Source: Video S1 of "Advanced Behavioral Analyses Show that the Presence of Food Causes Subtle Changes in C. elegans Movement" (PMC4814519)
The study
The authors film groups of C. elegans of four strains (wild type N2 and three npr-1 mutants) on NGM-agar plates with or without an E. coli lawn, and track each worm's midpoint, skeleton and outline with WormLab software to measure speed, bending angle, wavelength, omega bends (body bent more than 90° at the midpoint) and reversals.

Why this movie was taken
It is the example recording of wild-type N2 young adults on a plate with an E. coli (OP50) lawn. Worms were raised in liquid culture, transferred by flipping a membrane filter onto the plate, and filmed immediately with no habituation. Unstained worms, greyscale dissecting-microscope view, single panel; no fluorescent marker. Recorded for 60 s at 15 frames/s; the file has 902 frames, about half of them distinct. Original field 10.7 by 8.0 mm at 8.37 µm/pixel; at 640 by 480 this is about 16.7 µm/pixel if the whole field is shown. Illumination is slightly uneven because the field is off the plate centre. No clock or scale bar is printed.

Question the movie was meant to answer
How do wild-type worms move and posture themselves on a bacterial lawn during the first minute after transfer?

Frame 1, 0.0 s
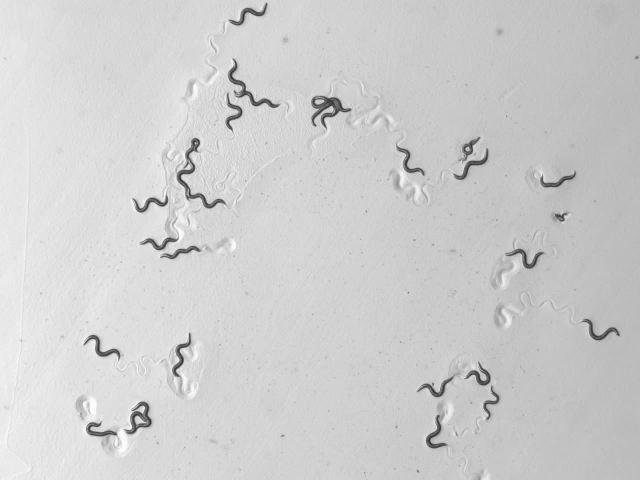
These are wild-type *C. elegans* young adults, each crawling on its side. Excitatory cholinergic and inhibitory GABAergic motor neurons contract dorsal and ventral body-wall muscle in alternation, and stretch feedback helps pass each bend along the body. On agar, the surface film presses the worm into a groove that resists side-slip, so the travelling wave becomes thrust. Reversals and deep omega bends redirect it. Food modulates this circuit: in other work, bacteria slow worms through dopamine and serotonin, and N2's high-activity NPR-1 receptor dampens the RMG sensory hub, favouring slow, solitary feeding. The experiment asks how N2 worms move and hold themselves on *E. coli* just after leaving liquid.

The worms have already switched to crawling: most hold about one to two S-shaped waves, and sinuous tracks trail from several. Many tracks begin at smooth pale patches, probably residual liquid or imprints where worms landed. Dispersal is incomplete. Several worms touch end to end or overlap, and a few are knotted together in one tangle; since they were deposited together, this need not be social aggregation. A few bodies are sharply curled, which could be turning, but one frame cannot show direction, speed or reversals. The textured, rimmed area among the worms may be disturbed bacterial film or a transfer mark.

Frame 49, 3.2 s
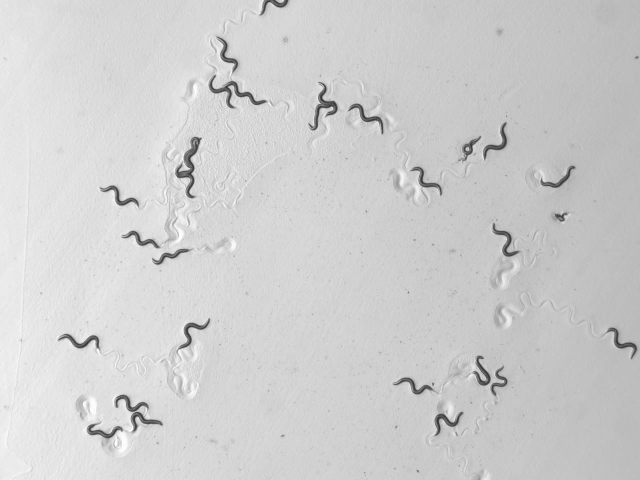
The worms are mostly in sustained forward crawling. B-type motor neurons, driven by the AVB command interneurons, probably carry the bending wave from head to tail. Freely moving animals advance with new track growing behind them, and each body follows almost the same curves its head cut, as expected when side-slip is small. The fastest cover about 0.4 to 0.6 mm in 3.2 s (roughly 0.13 to 0.18 mm/s), while a few barely shift. Recent transfer may be arousing them against food-induced slowing, but there is no off-food comparison here.

The tangle loosens as one worm crawls out, and a nearby looped pair opens, which supports chance overlap over stable aggregation. Yet another worm crawls onto a neighbour with a tightly curled end, so new contacts also form. One animal steers its front sharply onto a new heading without obviously backing up. I see no clear reversal, though overlaps could hide one.

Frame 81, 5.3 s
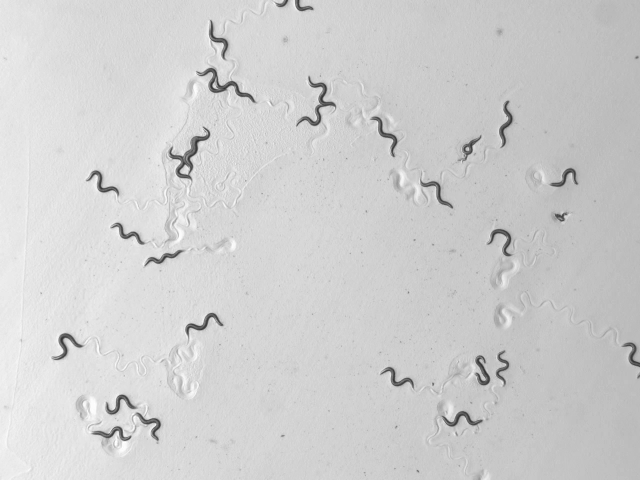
Several worms are now steering while still crawling forward, by exaggerating a head bend rather than backing up. In the clearest case, a leftward-moving worm hooks its head toward one side by about 3.9 s. The apex of that bend then stays almost fixed on the agar while the body threads through it, and track lengthens behind the tail. The head has therefore set the new path, and the wave carries the curvature back along the body. In other work, SMB, SMD and RIV head motor neurons bias such bends, but dorsal and ventral cannot be told apart here. The deepest bend is at lower right, where one worm doubles its front into a hairpin until its tip points back along its own body, the likely start of an omega turn. Another worm, beside a pale patch, folds its front into a deep arch whose outcome is unresolved.

Other animals keep shallower waves, the fastest at about 0.2 mm/s. The lower-left trio separates, while the two upper tangles only rearrange, so contact persists unevenly. I still see no clear reversal. Two small, coiled or compact forms stay in place and may not be active adults.

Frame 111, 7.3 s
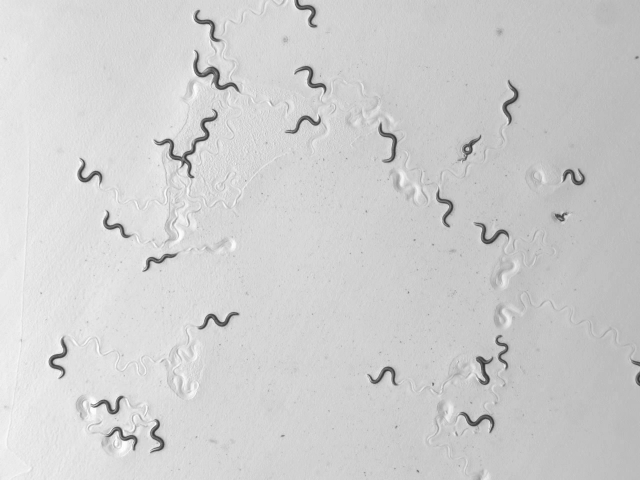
Deep bends now lead to different outcomes. The right-side worm beside the two-lobed pale patch carries its arch backward along its body: its head pushes away from the patch while the apex stays nearly fixed on the agar, and by 7.3 s it has regained an ordinary forward wave. The worm at the round patch further out also passes its arch tailward and adds an opposite bend in front, so its head again points upward. Both look like steering. The lower-right worm goes further: its front, folded back against its own body at 5.3 s, slides off sideways by about 6.4 s and leads away, with the body still to be drawn around the fold. This is the clearest omega-like bend so far, probably from sustained contraction of muscle on one side. It did not clearly back up first, so such a turn need not follow a reversal.

Contacts keep dissolving. The touching pair parts by about 6.3 s, and the larger tangle unzips into a crossed Y as its members extend apart. The upper overlapping worms still slide along each other. Free-moving worms reach roughly 0.16 to 0.19 mm/s, while one shallow-waved worm barely advances, so food has not imposed uniform slowing.

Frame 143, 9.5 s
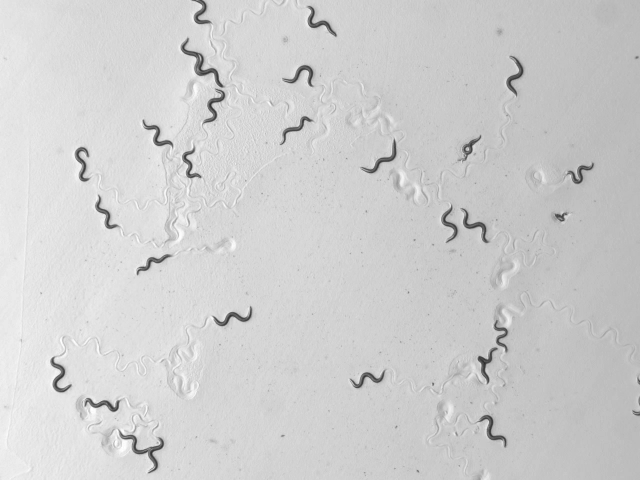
The tangle near the textured film has now fully resolved. By about 8.4 s its three members are separate: two crawl away on different headings, and the third bends but barely advances. Active crawling breaks these contacts, but it also creates new ones. One departing worm reaches the overlapping pair ahead of it, and two members of the lower-left trio meet again by about 9.1 s. Chance encounters in a crowded group could explain this.

Steering continues without clear reversals. At lower right, the worm that had doubled back keeps leading off to one side while its body is drawn around the fold, so the omega-like bend is turning it well over 90° during forward crawling. A worm near the centre swings its front from downward to leftward, and the bend passes back as it advances. The leftmost upper worm now hooks its head almost back on itself, probably through stronger one-sided contraction of head and neck muscle. The outer-patch worm settles into a tight S with one end reaching away, so its arch was steering.

Speed stays uneven, from about 0.20 mm/s to roughly 0.05 mm/s, so individual state or local surface conditions may matter.

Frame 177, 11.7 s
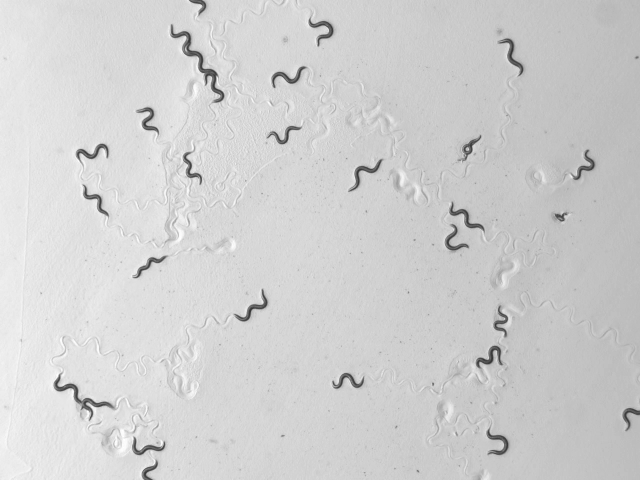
The leftmost upper worm has completed a sharp reorientation without first backing up. Its hooked head swings outward by about 10 s, and the bend then passes backward while its apex stays nearly fixed on the agar. By 11.7 s the worm holds a W-shape heading back rightward, having turned well over 90°. This resembles an omega-type turn made during forward motion, probably by prolonged one-sided contraction of head and neck muscle. The hairpin worm at lower right also finishes, its rear pulled clear of the fold by 11.7 s.

Three other worms now make deep U-shaped bends with their fronts: one at the top, one in the right-hand pair and one at lower right. The heading changes are still in progress, so neither omega turns nor food-driven searching can be assigned yet.

Contact keeps turning over. The upper overlapping pair draws out into a file, with a third worm still touching from behind, while the lower-left worm curves onto a neighbour by about 10.6 s. The lowest worm there instead crawls out of view. Steady crawlers reach about 0.13 to 0.16 mm/s, whereas the shallow-waved worm stays near 0.03 mm/s.

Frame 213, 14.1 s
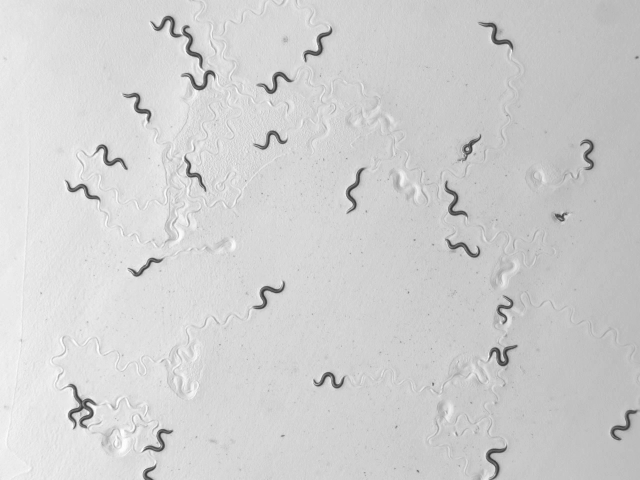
Forward steering has resolved the three deep bends pending at 11.7 s. The top worm and the lower-right worm open from a U into an S, each with its front now leading downward. The lower member of the right-hand pair leads off to the right as its rear is drawn around the bend. In all three the body follows the head, so the deep curve was passed tailward, with no clear reversal first. The leftmost upper worm also returns to an ordinary wave after its sharp turn.

A new turn begins at a contact. The rear worm of the upper file hooks its front end off its neighbour by about 12.5 s, then threads round into a leftward W. Touch-evoked head withdrawal could contribute, but spontaneous steering would look the same. Meanwhile the lower-left pair becomes more intertwined.

The upper-right worm crawls at about 0.18 mm/s, while the shallow-waved worm stays near 0.03 mm/s. The lawn still permits both fast travel and near-dwelling.

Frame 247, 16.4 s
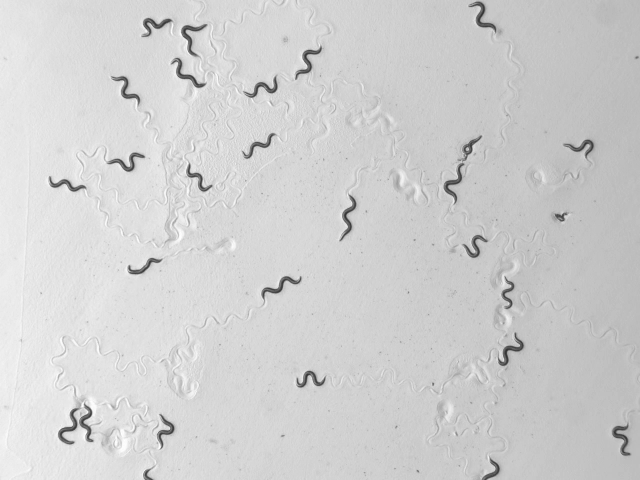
Steering and contact-breaking continue, all by forward crawling. The outer-patch worm has now clearly turned back: its hooked front at 14.1 s extends leftward by 16.4 s while its rear is still drawn around the bend. This large heading change builds up from successive forward bends, without a clear reversal or tight head-to-tail omega. The lower-left pair unwinds and ends side by side, and the upper file splits into three separate worms, its middle member hooking its head away from the leader. Touch-evoked withdrawal is possible, but undirected turning would also break such contacts.

Speeds diverge further. The worm right of the textured film runs downward at about 0.20 mm/s with a regular wave. The shallow-waved worm makes almost no net progress, yet its front bends into a hook, so its head muscles remain active. Its state resembles dwelling, although feeding cannot be judged without pharyngeal pumping. Another worm crawls up to the coiled form at upper right, whose loop stays fixed while its free end flexes only slightly.

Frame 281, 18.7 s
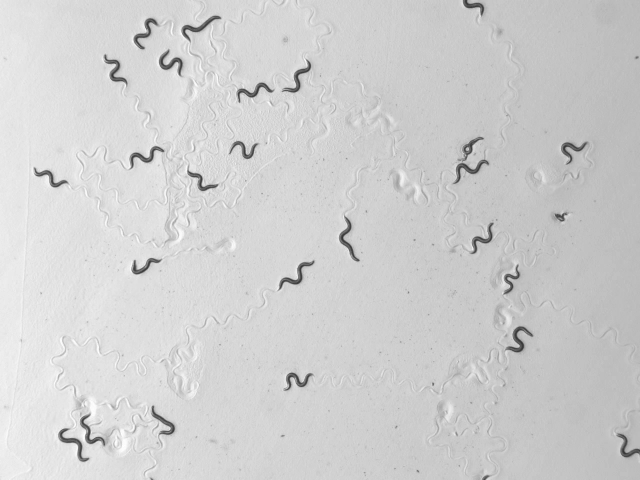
Forward crawling and steering still dominate, but worms convert the wave into progress at different rates. The worm right of the textured film, with long, open waves, covers about 0.16 mm/s, while the tightly waved worm at lower centre makes about 0.10 mm/s, probably because deep bends spend more path length per unit of net travel. Wave frequency matters too: the shallow-waved worm only tightens its head hook while its tail stays in place. Head muscle is thus active without a wave driving the body forward.

A worm in the upper group threads around a bend and extends a nearly straight front rightward, while a neighbour folds into a compact S. The outer-patch worm curls its front downward, prolonging its turn. I see no clear reversal.

At upper right, the worm beside the coiled form steers away. The form's free end now curves over while its loop stays closed. It is therefore probably alive, but because that end flexed a little before any neighbour arrived, the bend need not be touch-evoked. Elsewhere, a follower nears the tail of the worm ahead.

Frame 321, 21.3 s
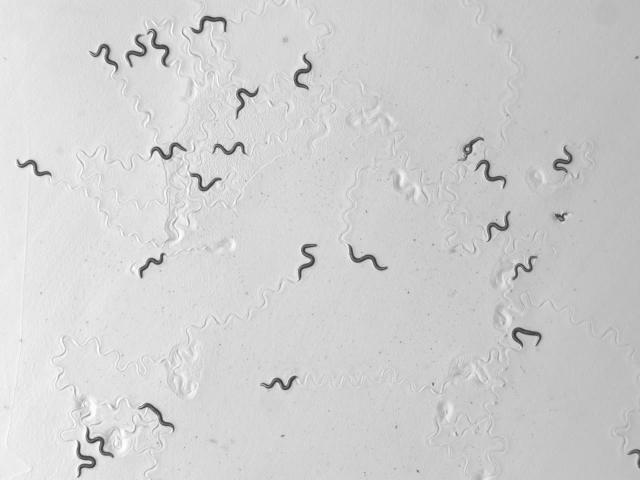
Forward crawling is now briefly interrupted: two worms make what look like the first short reversals. Touch or spontaneous activity can shift control from AVB to AVA command interneurons, so that A-type motor neurons drive the wave from tail to head.

The follower in the upper file had neared the worm ahead. Its front pulls back and its rear slides backward about 0.1 mm by 19.5 s; its head then swings down and hooks to the other side by 21.3 s. This resembles a reversal followed by a turn, possibly touch-evoked. The nearly stationary hooked worm also opens its hook and slips about 0.1 mm back along its own track, leaving its former head position empty. No neighbour touches it, so that one may be spontaneous.

Elsewhere worms steer forward: the fast central runner veers rightward at about 0.17 mm/s, while the tightly waved worm keeps about 0.10 mm/s even as its front stretches out. Two upper-left worms converge, so contacts still form.

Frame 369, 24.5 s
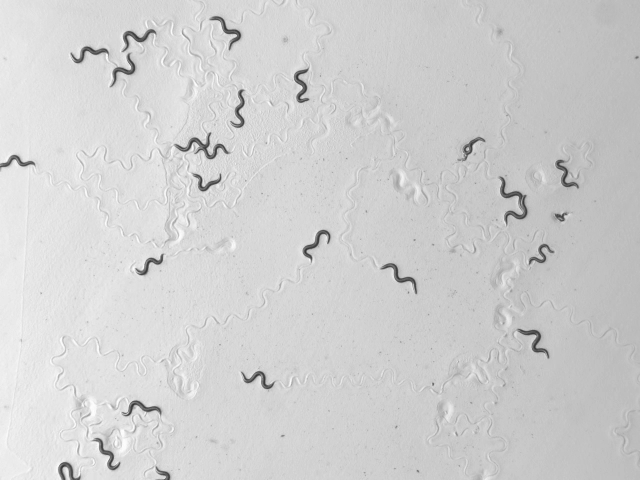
Forward crawling is now carrying worms into new contacts, and touch does not reliably make them back away. Two worms above the slow, bent animal approach head-on, meet at about 23.5 to 24 s and keep sliding until their fronts cross at 24.5 s, with no clear withdrawal. In other work, nose touch can trigger reversal through ASH and AVA; here the contact may be too glancing, or forward drive may override it. At right, two worms also converge and end alongside each other. With no lasting approach or clumping, chance encounters remain sufficient.

The slow worm at the left that slipped backward bends its front again near the position it vacated. Its reversal was therefore brief and has not led to travel. Elsewhere the top, outer-patch and lower-right worms open deep bends into S-shaped waves, completing forward turns. The central runner holds about 0.20 mm/s and the tightly waved worm about 0.11 mm/s, so the spread in speed persists.

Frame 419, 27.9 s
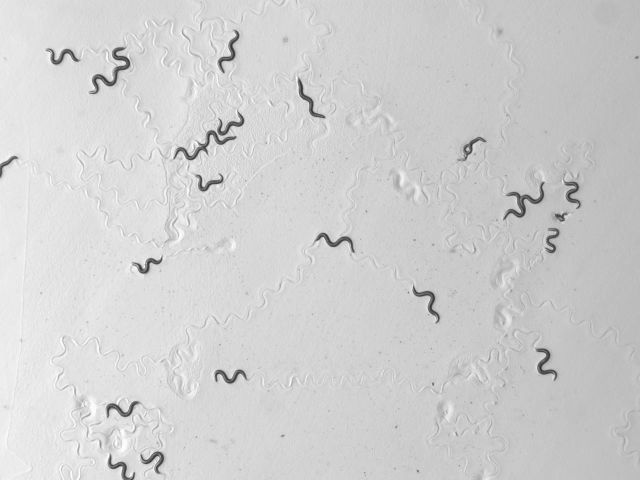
Worms continue forward through head-on contact, and this interval tests that more strongly. The two that met above the slow, bent worm shorten into a compact overlap by about 25.7 s. They then draw out again, each probably emerging on the side the other came from. Touch input seems to have been weak or outweighed by forward drive. A third worm crawls down and touches the pair by about 26.7 s, and its front then curls against the neighbour without a clear reversal. At right, the touching worms open into a Y as one leads away, while an upper-left worm curves down onto another.

Wave shape is also flexible within one animal: the worm above and right of the trio unfolds from a tight S to nearly straight while still moving down, so its bends have become much shallower. The central runner keeps about 0.19 mm/s, and the tightly waved worm rises to about 0.13 to 0.14 mm/s. The left slow worm still flexes its front almost in place.

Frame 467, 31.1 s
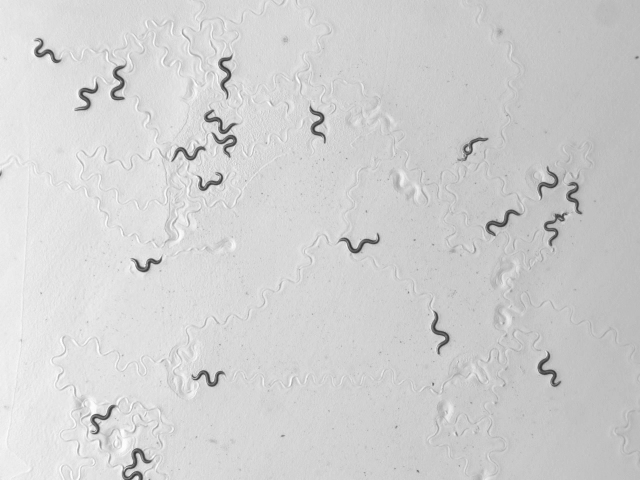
The worms break contact mainly by crawling onward, without the clumping expected of social feeding. The touching pairs at upper left and at right separate by about 29.5 s, their members taking different headings, and the leftmost member of the trio also comes free. That worm, whose head leads leftward after the crossing, then backs up about 0.1 mm from about 30 s and is still backing at 31.1 s. AVA-driven reversal is likely, and it begins after contact has ended. The other two remain pressed together, while at lower left two worms converge and overlap.

At right, two worms bring their noses to the small compact form from opposite sides. One draws its head aside by about 30.5 s and swings it away; the other keeps its nose against the form from about 29.5 s without backing up yet. Nose contact is thus met with different responses.

The central runner makes about 0.17 mm/s and the tightly waved worm about 0.11 mm/s. The worm that had straightened regains deep S-bends, so its shallow posture was temporary. The left slow worm still flexes with almost no net travel, so dwelling-like and travelling states coexist on the same lawn.

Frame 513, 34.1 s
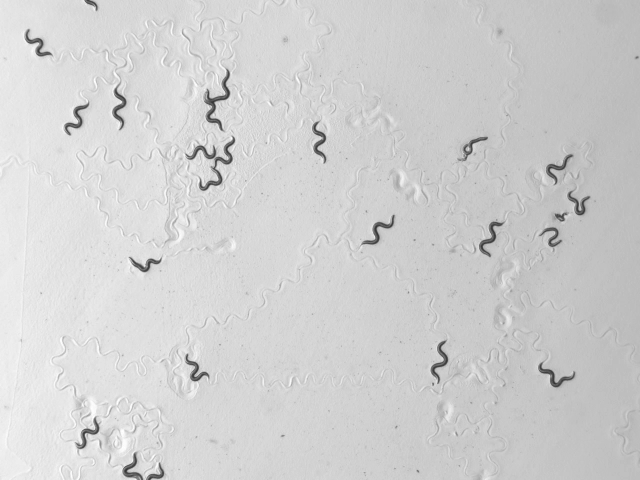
Nose contact now ends in a clear reversal. The worm holding its nose against the small compact form backs off about 0.2 mm from about 32.1 to 33 s, then swings its head to the opposite side and crawls leftward by 34.1 s. This fits nose-touch avoidance through ASH and AVA, known from other work, although it came about 2.5 s after contact began. The form stays put. The other worm that had touched it folds its front into a tight U.

Forward crawling keeps exchanging one contact for another elsewhere. The two worms still pressed together at 31.1 s part by about 32 s. The upper one crawls on and meets a descending neighbour head-on near 32.6 s, and their fronts slide together without clear withdrawal. The other's front swings down and meets the slow, bent animal by 34.1 s. The leftmost former trio member keeps backing toward this group, about 0.2 mm net in 3 s with its head trailing, a sustained backward run that probably reflects prolonged AVA and A-type motor neuron drive.

The tightly waved worm steers its front upward at the pale patch, slowing to about 0.08 mm/s net. The central runner keeps about 0.15 mm/s, and the left slow worm only flexes in place.

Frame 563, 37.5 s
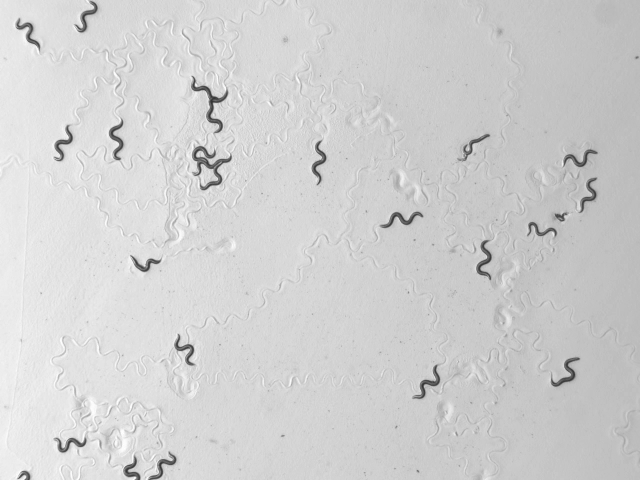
Reversals now lead into turns. The backing worm near the slow, bent animal stops by about 35 s, then curls its front under and round until its body forms an Ω-shaped loop. In other work, long reversals are often coupled to such omega turns (PMC6062986); its head is soon hidden among neighbours, so the outcome is only probable. The worm that backed off the small compact form opens its arch into an S by about 36 s and crawls away leftward, completing its reversal and turn. Its neighbour above opens from a deep U into an S heading upward, and the lower-right worm swings its front up; I see no clear reversal before these two.

Contact does stall one animal. In the head-on pair, the descending worm drives on, its front emerging up and left as its tail follows. The ascending worm's tail stays almost fixed, and its front appears to fold away at the contact. Below, another worm crawls head first leftward beneath the looped worm, closing the tangle.

The central runner slows to about 0.13 mm/s while curving across the tightly waved worm's old groove instead of following it. The tightly waved worm leaves the pale patch at about 0.11 mm/s. The left slow worm stays almost fixed, consistent with persistent low forward drive.

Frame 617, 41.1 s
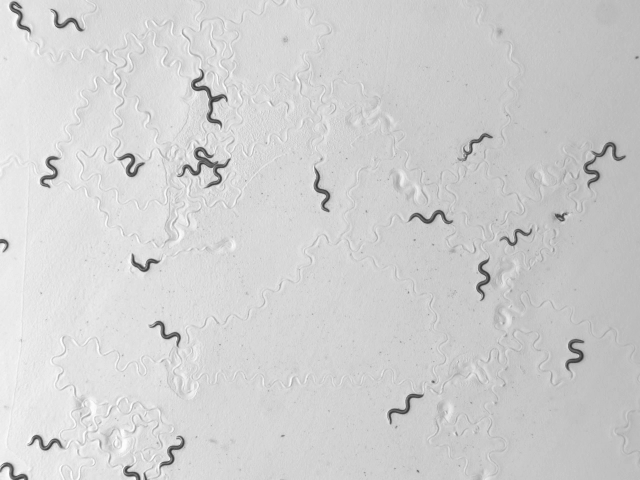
Head-led steering still dominates, and one upper-left worm shows it cleanly. Its front swings from downward to rightward at about 38.1 s, then hooks down and back up while the rear is drawn through the bends, folding it into a tight S by 41.1 s. Alternating deep head bends, probably driven by head motor neurons, have compacted its posture without a clear reversal first. The leftmost topmost pair member likewise keeps crawling outward, while its neighbour turns from downward to up-left.

The closed tangle opens as one member crawls head first leftward by 0.2 to 0.3 mm. This is the worm that turned down onto the slow, bent animal; the one that had backed up stays looped behind it. In the head-on pair above, the stalled worm's front now emerges to the right along its neighbour's tail, so contact has redirected it rather than sent it backward. At right, a following worm reaches the rear of the one ahead as both advance.

The coiled form at upper right begins to open, a gap appearing in its loop while one end stays anchored. The central runner recovers to about 0.15 mm/s, and the tightly waved worm holds 0.12 mm/s. The left slow worm flicks only one end, so its low-travel state persists.

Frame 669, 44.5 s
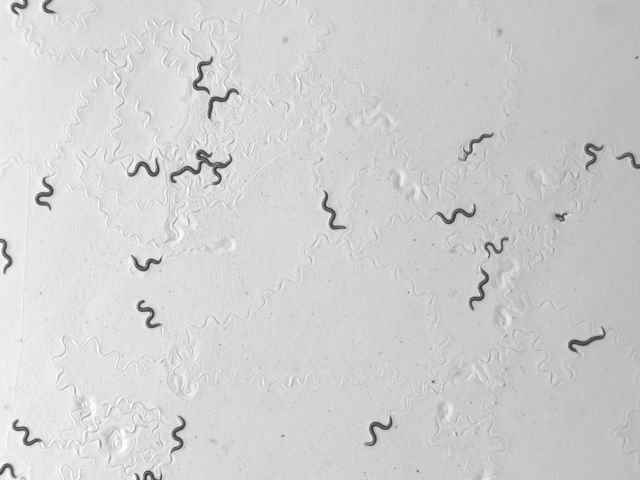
The worms are again breaking contact by moving off, now in three places. At right, the leader draws clear of its follower by about 42.5 s and starts leaving the field, while the follower bends its front another way. The Y-shaped pair pulls almost fully apart: both worms lead with their fronts, one upward and the other to the right, and each tail is drawn through the junction last, so the encounter ends in forward crawling. One trio member crawls a further 0.1 to 0.15 mm leftward, but the other two stay entangled. Of these, the slow, bent animal creeps forward slightly, its tail leaving a short groove.

The tightly folded upper-left worm opens into a W as its front swings down, then up, and advances rightward toward the trio. Its fold was therefore temporary steering within forward crawling. The lower-right worm also unfolds its S, sending out a nearly straight front, probably because the next head bend is weak or delayed.

The central runner reaches about 0.17 mm/s and the tightly waved worm 0.12 mm/s; the left slow worm barely flexes. I see no clear reversal.

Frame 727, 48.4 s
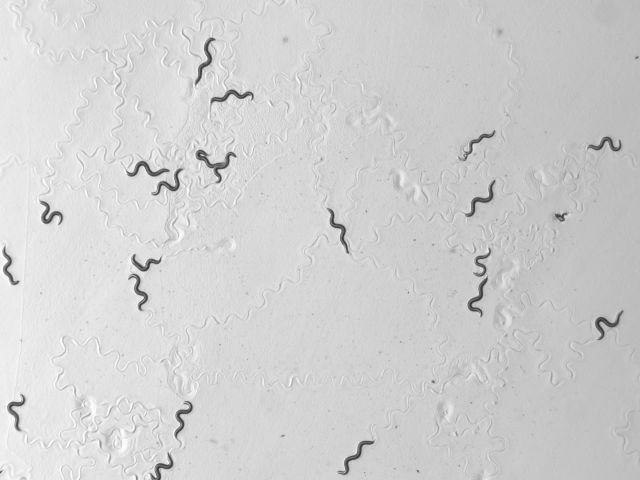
Forward crawling is again breaking old contacts while setting up near-contacts. The trio member that had been crawling leftward pulls free by about 46.7 s and steers its front just beneath the head of the upper-left worm coming from the opposite side. That worm barely advances and swings its head up and down about 0.1 mm away, without clear touch or withdrawal. The two former neighbours stay entangled, one of them tightly curled. The Y-shaped pair is now fully apart. On the right, one worm turns down and comes up behind another by 48.4 s, forming an end-to-end file.

The leftmost free worm shows another head-led turn: its front hooks at the bottom of its path, swings right by 47.1 s, then curls down as the body follows. The lower-right worm regains deep S-bends, so its straight front was a passing lapse in bending.

The tightly waved worm, at about 0.11 mm/s, brings its head up to the slow worm, whose near end now curls. Touch could have evoked this, but that worm flexes spontaneously too, and neither backs away. The central runner keeps about 0.15 mm/s. I see no clear reversal.

